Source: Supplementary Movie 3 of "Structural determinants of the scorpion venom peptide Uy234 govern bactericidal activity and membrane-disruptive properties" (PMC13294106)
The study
The authors compare Uy234, an 18-residue amidated antimicrobial peptide from the scorpion Urodacus yaschenkoi, with two variants: Uy234-A (proline 9 replaced by alanine) and Uy234-C (not amidated). They test them on bacteria and on artificial lipid membranes.

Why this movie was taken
It is one of a pair comparing Uy234 and Uy234-A on single vesicles; this one is Uy234-A (label "Uy234A"). No living cells are filmed. A giant unilamellar vesicle (GUV) of the lipid DOPC, about 25 µm across, is held by micropipette aspiration at about 1 mN/m membrane tension, and peptide is injected nearby (1 µM in the caption; the methods give a local 10 µM). Phase contrast, one panel, no fluorescent marker. GUVs are made in sucrose and diluted into glucose, so inside and outside differ in refractive index; contrast reports whether this difference is kept. 25 frames; no clock, frame interval, injection time or scale bar given. "imgflip.com" is a watermark.

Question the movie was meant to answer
What, if anything, happens to the vesicle's shape, integrity and contrast during exposure to Uy234-A?

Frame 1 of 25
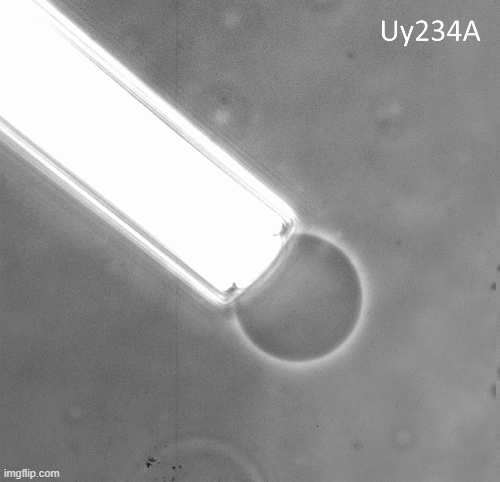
The DOPC bilayer forms a closed, protein-free shell around a sucrose solution, a stripped-down model of a cell membrane on which only lipid and peptide can act. DOPC is fluid and carries no net charge, so a cationic peptide such as Uy234-A must bind mainly by burying its hydrophobic face among the lipids. Pipette suction keeps the membrane at about 1 mN/m, well below the roughly 9 mN/m at which pure DOPC ruptured in one set of electrical-tension measurements (PMC9040846). In other peptide-lipid systems, insertion expands the membrane area, and at higher coverage it can open pores that leak solute or burst the vesicle. Replacing proline 9 with alanine probably removes a helix kink, and the experiment asks whether the variant still disturbs the bilayer.

At this point the membrane is intact and taut: the part outside the pipette is smooth and round, without visible buds, folds or gaps. A pale smudge lies over the rim near the pipette shoulder; it is probably blurred bath particles at another depth rather than a defect, because the membrane edge runs on smoothly beneath it. The vesicle still holds its sucrose, since its lumen is darker than the surrounding glucose and bordered by a bright halo; the paler lumen near the pipette mouth is probably glare, not leakage. Glare also hides any membrane drawn into the pipette, the usual gauge of area change. Whether peptide has already arrived cannot be told, so this frame is a reference state, not a proven pre-exposure baseline.

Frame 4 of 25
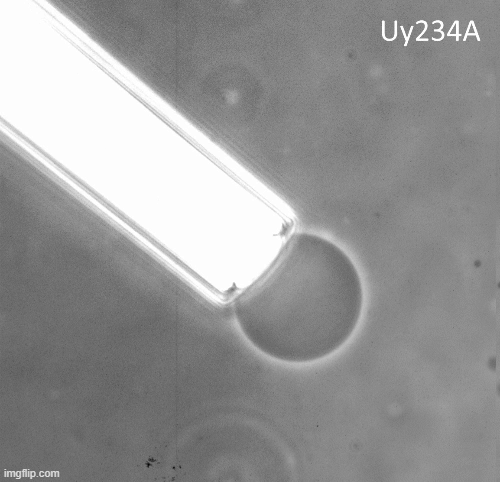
The bilayer keeps holding its load and its contents: the vesicle outside the pipette has the same size and round, taut outline as before, and its lumen is still darker than the glucose around it, with the halo intact. No large pore has opened, because in a fluid DOPC membrane under suction, sucrose and glucose would exchange and the vesicle would lose contrast or be pulled into the pipette.

A small amount of peptide insertion is still possible. If Uy234-A wedged into the outer leaflet, the added area would feed the hidden tongue of membrane inside the pipette, and the outer sphere would shrink to supply the volume that fills it.

The smudge that lay over the rim beside the pipette has moved off toward the bath and left the rim smooth, as a passing group of particles would. Other out-of-focus particles and a free vesicle also drift past the stationary vesicle on differing paths, so the outside fluid is moving. That could be the peptide injection or ordinary convection, and it does not show that peptide has reached the membrane.

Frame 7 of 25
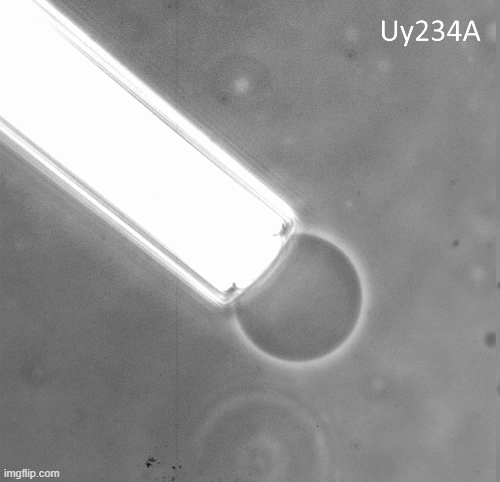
The vesicle did not visibly respond over this interval. Its membrane still closes in a smooth, taut curve against the pipette mouth, the exposed sphere keeps its size, and the lumen stays darker than the bath, so the bilayer is still separating most of its sucrose from the glucose outside.

This argues against lasting large pores, and also against more than slight insertion. Because this pipette is almost as wide as the vesicle, any membrane gained would carry much volume into it: a 1% gain in area, with volume conserved, should shrink the exposed sphere's radius by roughly 1–2%. The radius instead stays constant to about 0.1%, so area growth above about 0.2% is unlikely even though the tongue itself is hidden. Uy234-A could therefore be absent or bound sparsely.

A faint haze passes beside the pipette shoulder and continues the path of the particles that earlier lay over the rim there, so it is probably out-of-focus material carried in the moving bath rather than escaping contents.

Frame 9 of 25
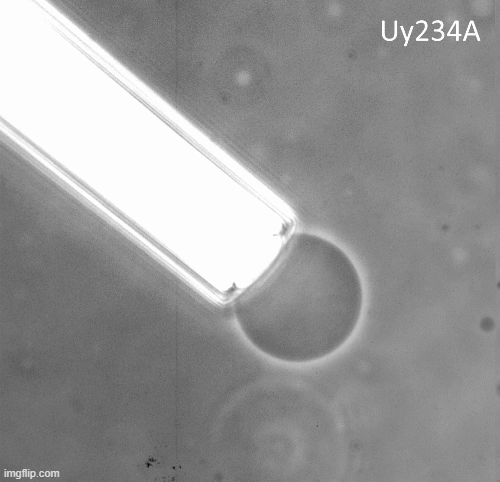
The vesicle shows no visible response: its exposed membrane keeps the same size and smooth curve against the pipette mouth, and its lumen stays darker than the bath, so the bilayer still holds back most of its sucrose.

Survival under suction adds a further limit. In other work, the edge of a pore in pure DOPC costs roughly 10–30 pN, so at 1 mN/m a hole wider than a few tens of nanometres would tend to grow and rupture the vesicle, while a smaller one would tend to reseal. Peptides can lower that cost by lining the edge, but here no hole has run away. Small or brief pores, and peptide lying in the outer leaflet, remain possible.

An out-of-focus vesicle below drifts toward the held one, and nearby particles also shift, so bath flow continues without visibly deforming the held membrane. Whether that flow carries Uy234-A remains unknown.

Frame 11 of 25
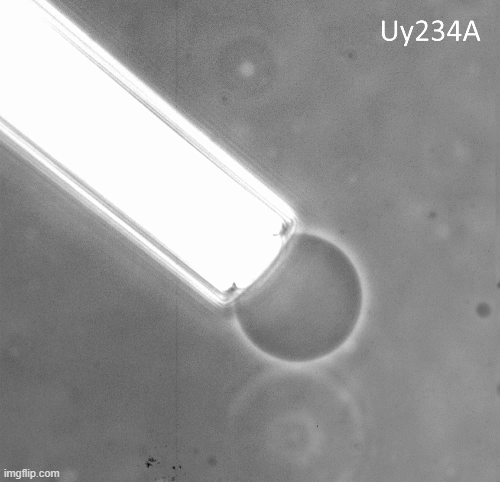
The DOPC bilayer again shows no visible response, and its sucrose load persists: the exposed sphere keeps its size and smooth curve, and the lumen remains darker than the bath. Contrast loss is cumulative, since sucrose that escapes through even brief pores is not recovered. The steady contrast therefore argues against extensive total leakage so far, as well as against a large open pore, though a few short-lived pores could release too little sugar to see.

A faint swelling of the halo on the side away from the pipette could be mistaken for a bud or a jet of escaping contents. It is an out-of-focus particle arriving from the bath: the same pale spot has been drifting straight toward this part of the rim since the first frames, so it did not come from the membrane, whose edge beneath it stays smooth. The free vesicle below now overlaps the held vesicle's halo, but it lies in another focal plane, so this shows neither adhesion nor fusion. Its approach does not visibly deform the held membrane.

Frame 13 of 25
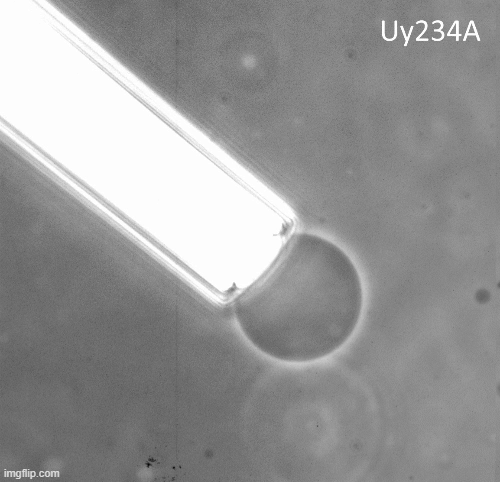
The DOPC vesicle still shows no visible response to Uy234-A: the exposed sphere keeps its size and smooth, taut curve against the pipette, and the lumen stays darker than the bath, so most of the sucrose is still held inside.

The halo swelling was not a bud or a leak. The particle behind it crosses the rim in a straight line without slowing and now shows as a faint spot just inside the vesicle's outline, so it is drifting above or below the vesicle. A real passage through the bilayer would need a micrometre-scale opening, which a membrane under suction should not survive, and the rim there stays continuous.

The free vesicle below slides diagonally past the held one without being caught or deforming it, which further weakens any reading of adhesion or fusion. Sparse peptide binding remains possible, but the constant size of the exposed sphere leaves room for only very slight area growth, a few tenths of a percent at most.

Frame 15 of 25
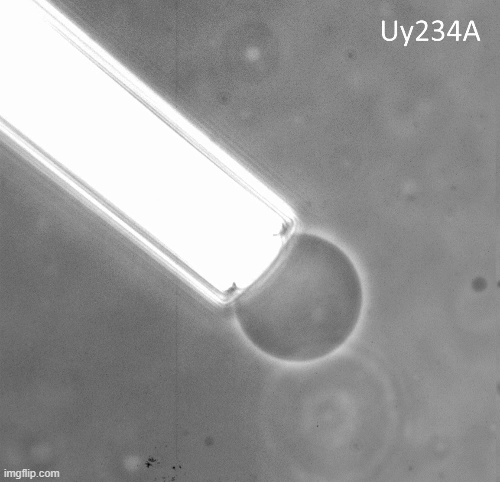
The DOPC bilayer still shows no visible response to Uy234-A: the exposed sphere keeps its size and taut curve, and its lumen stays darker than the bath, so most of the sucrose is still held inside.

The faint spot within the vesicle's outline moves steadily toward the pipette, at the same pace and on the same line as when it was still out in the bath, about 2 µm per frame if the vesicle is 25 µm across. A speck caught by the membrane should have changed course, so this is a particle passing above or below the vesicle, not a peptide-made defect. The free vesicle below keeps sliding past without being caught.

Such stability would not by itself mean that Uy234-A is inactive against bacteria. Bacterial membranes usually contain anionic lipids that attract cationic peptides, whereas neutral DOPC lacks that pull, so too little peptide may be bound here. Lack of charge alone is not enough to protect DOPC, however: in the companion movies of parent Uy234, DOPC vesicles leak and burst. That parent peptide is strongly hydrophobic with a charge of +3 (PMC6844485), and the proline-to-alanine exchange should not change the charge.

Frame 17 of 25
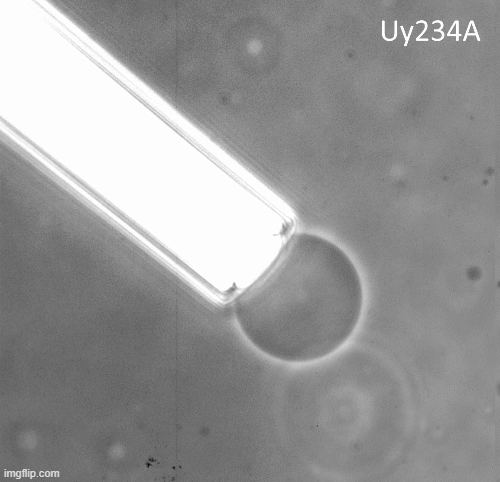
The DOPC bilayer still shows no visible response to Uy234-A: it holds its exposed size and taut curve, and its lumen stays darker than the bath, so most of the sucrose remains inside. The membrane is therefore still behaving as a closed, fluid shell under suction, without detectable permeabilisation.

The faint spot keeps moving toward the pipette and grows harder to see against the paler lumen there, while the rim stays continuous. This again favours a particle passing above or below the membrane over a peptide-made defect.

The free vesicle, now about at its closest, crosses the particles' path at a wide angle rather than following it, so fluid at different depths is probably moving in different directions. The drift has been steady, with no sudden jet or acceleration that could mark the start of an injection. That looks more like convection, though a gentle or already running injection is not excluded. Such mixing could dilute locally delivered peptide, and because binding to neutral lipid is usually weak and reversible, the coverage on this membrane could stay low.

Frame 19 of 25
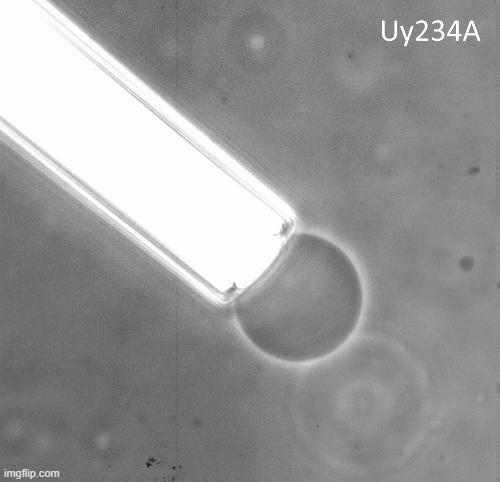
The DOPC bilayer still shows no visible response to Uy234-A: the exposed sphere keeps its size and taut curve, and its lumen stays darker than the bath, so most of the sucrose is still held inside.

The faint spot is still just traceable against the paler lumen, moving toward the pipette much as nearby free particles do. A pale tuft at the held vesicle's lower rim is probably where the drifting free vesicle's out-of-focus edge crosses the halo, not a membrane tether or leak, as the rim stays smooth and the tuft shifts along it with the free vesicle.

Phase contrast follows sugar, not ions. In other systems, peptides can make defects that conduct ions while passing little sucrose, and in bacteria that could collapse the membrane potential. Such defects could go unseen here.

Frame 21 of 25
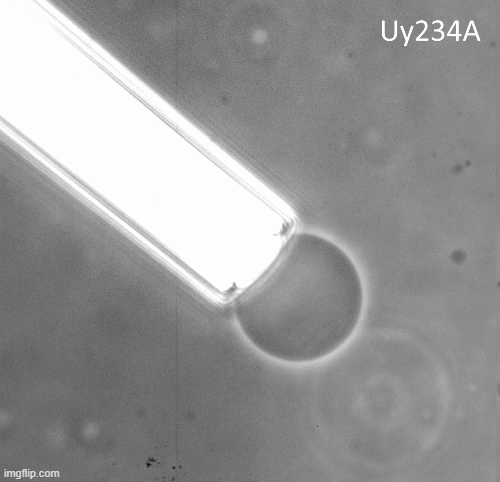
The DOPC bilayer still shows no visible response to Uy234-A: the exposed sphere keeps its size and smooth, taut curve, and its lumen stays darker than the bath, so most of the sucrose is still held inside.

The pale tuft at the lower rim fades as the free vesicle slides away from it, which supports reading it as overlapping out-of-focus light rather than a tether or leak. The faint spot can no longer be told apart from the paler lumen, and the rim shows no mark from its passage.

Lack of response so far does not rule out a later one. With other peptides on anionic giant vesicles, leakage can begin after minutes to hours, after a dose-dependent lag for some peptides and at random times for others (PMC9280716), and vesicles in one sample can fail at different times. With no clock or injection time, and only one vesicle held, such a delay could outlast this recording.

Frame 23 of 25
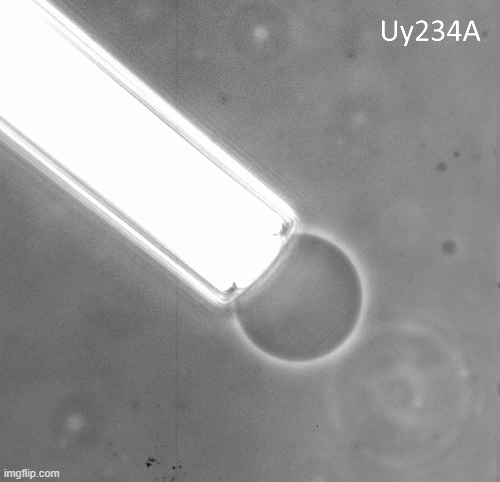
The DOPC bilayer still shows no visible response to Uy234-A: the exposed sphere keeps its size and smooth curve against the pipette, and its lumen stays darker than the bath, so most of the sucrose is still held inside.

The free vesicle continues to slide away without pulling on the held membrane. Two pale specks now lie over its blurred outline and interior, but they were out in the bath a few frames ago and move toward the pipette, on a path that diverges widely from the vesicle's own. They are therefore bath particles at another depth, not defects or attached aggregates.

Survival at this suction shows only that any bound peptide has not weakened the bilayer enough to rupture at about 1 mN/m. In other work, pure DOPC withstood several times that tension (PMC9040846), and membrane-active peptides can lower the limit. Uy234-A could have weakened the membrane partly without any visible sign, which stronger suction might reveal.

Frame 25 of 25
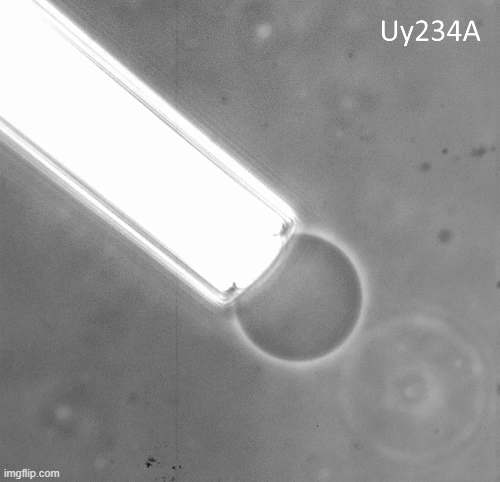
The DOPC vesicle ends the recording as it began, with no visible response to Uy234-A: it is still held, round and taut against the pipette, and its lumen is still darker than the bath. Its exposed radius has stayed within about 0.2% throughout, so the bilayer has neither ruptured, nor lost most of its sucrose, nor gained appreciable area.

The free vesicle slides on with its blurred outline unbroken, although peptide exposure there is equally unknown. The pale specks over it keep moving toward the pipette, and the one that lay on its outline now lies inside it, as expected for bath particles at another depth.

If peptide did reach the membrane, it probably bound too sparsely or too shallowly to open large or lasting pores in this neutral lipid. In the companion movie, a DOPC vesicle held in the same way near parent Uy234 also looked unchanged for 22 frames, then shrank by about 14% in radius and was gone one frame later. The parent peptide can thus destroy this bilayer with little warning, and losing the proline 9 kink might explain the difference. One vesicle each, with unknown delivery times, cannot prove it, and brief or ion-only defects and delayed lysis remain open.

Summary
The DOPC bilayer acts as a minimal model of a cell membrane: a fluid, uncharged lipid shell that holds sucrose inside and glucose outside while pipette suction keeps it taut at about 1 mN/m. Uy234-A would have to bind mainly through its hydrophobic face. In other peptide-lipid systems, insertion adds membrane area, and higher coverage opens pores that leak solute or burst the vesicle.

None of these outcomes became visible. From frame 1 to frame 25 (no clock, so only frame numbers can be given), the exposed sphere kept its radius to within about 0.2% and its smooth curve, and its lumen stayed darker than the bath, with no trend in contrast. A halo swelling at frame 11 and a faint spot crossing the vesicle's outline in frames 13–19 were one bath particle, which had been drifting straight toward the rim since the first frames and crossed at another depth without changing speed. A free, out-of-focus vesicle approached, overlapped the held vesicle's halo from about frame 10, came closest around frames 15–17 and then slid away. The bath therefore kept moving while the held membrane remained closed and stable.

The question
Within visible limits, nothing happened to the held vesicle: there was no rupture, budding, shrinkage or obvious sucrose loss in any of the 25 frames. Glare hides the tongue inside the pipette, but with so wide a pipette a 1% area gain at constant volume should shrink the exposed radius by roughly 1–2%, so gains above a few tenths of a percent are unlikely. In the companion movie of parent Uy234, a similar held vesicle kept its size and contrast through frame 22, shrank by about 14% in radius at frame 23 with its contrast still present, and was gone at frame 24. DOPC can therefore be destroyed by the parent peptide, and the destruction is abrupt.

The comparison suggests that Uy234-A is less disruptive, but only weakly. Nothing marks the peptide, so no frame shows when, or whether, it reached the membrane. This recording runs only three frames longer than the parent's quiet period, with start times and frame interval unknown. Sparse insertion, brief or ion-only pores and delayed lysis remain possible, and one vesicle per peptide cannot show what proline 9 does.

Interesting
1. The free vesicle slides past the held one without visible capture or deformation (closest in frames 15–17). Peptide may not be making these membranes sticky, but different focal depths make this weak evidence. Pressing two pipette-held vesicles together, with and without peptide, would test adhesion.

2. The free vesicle and some particles drift on widely diverging paths, about 110–130° apart (frames 15–25), and at steady speeds with no sudden jet, so fluid probably moves differently at different depths by convection. This could dilute injected peptide and keep membrane coverage low. I am confident about the diverging motion, but its effect on dose is a guess. Co-injecting a fluorescent tracer, or using labelled Uy234-A, would measure delivery.

3. Parent Uy234 gives no visible warning before the held vesicle fails, and in the companion movie of many DOPC vesicles individual ones fade or vanish at different frames while neighbours persist. If Uy234-A acts by similar rare, sudden events, one quiet vesicle says little. Confidence in the abruptness is good, but extending it to Uy234-A is a guess. Timing failure in many vesicles per peptide, held and free, with and without anionic lipid, would separate a slower rate from no activity.

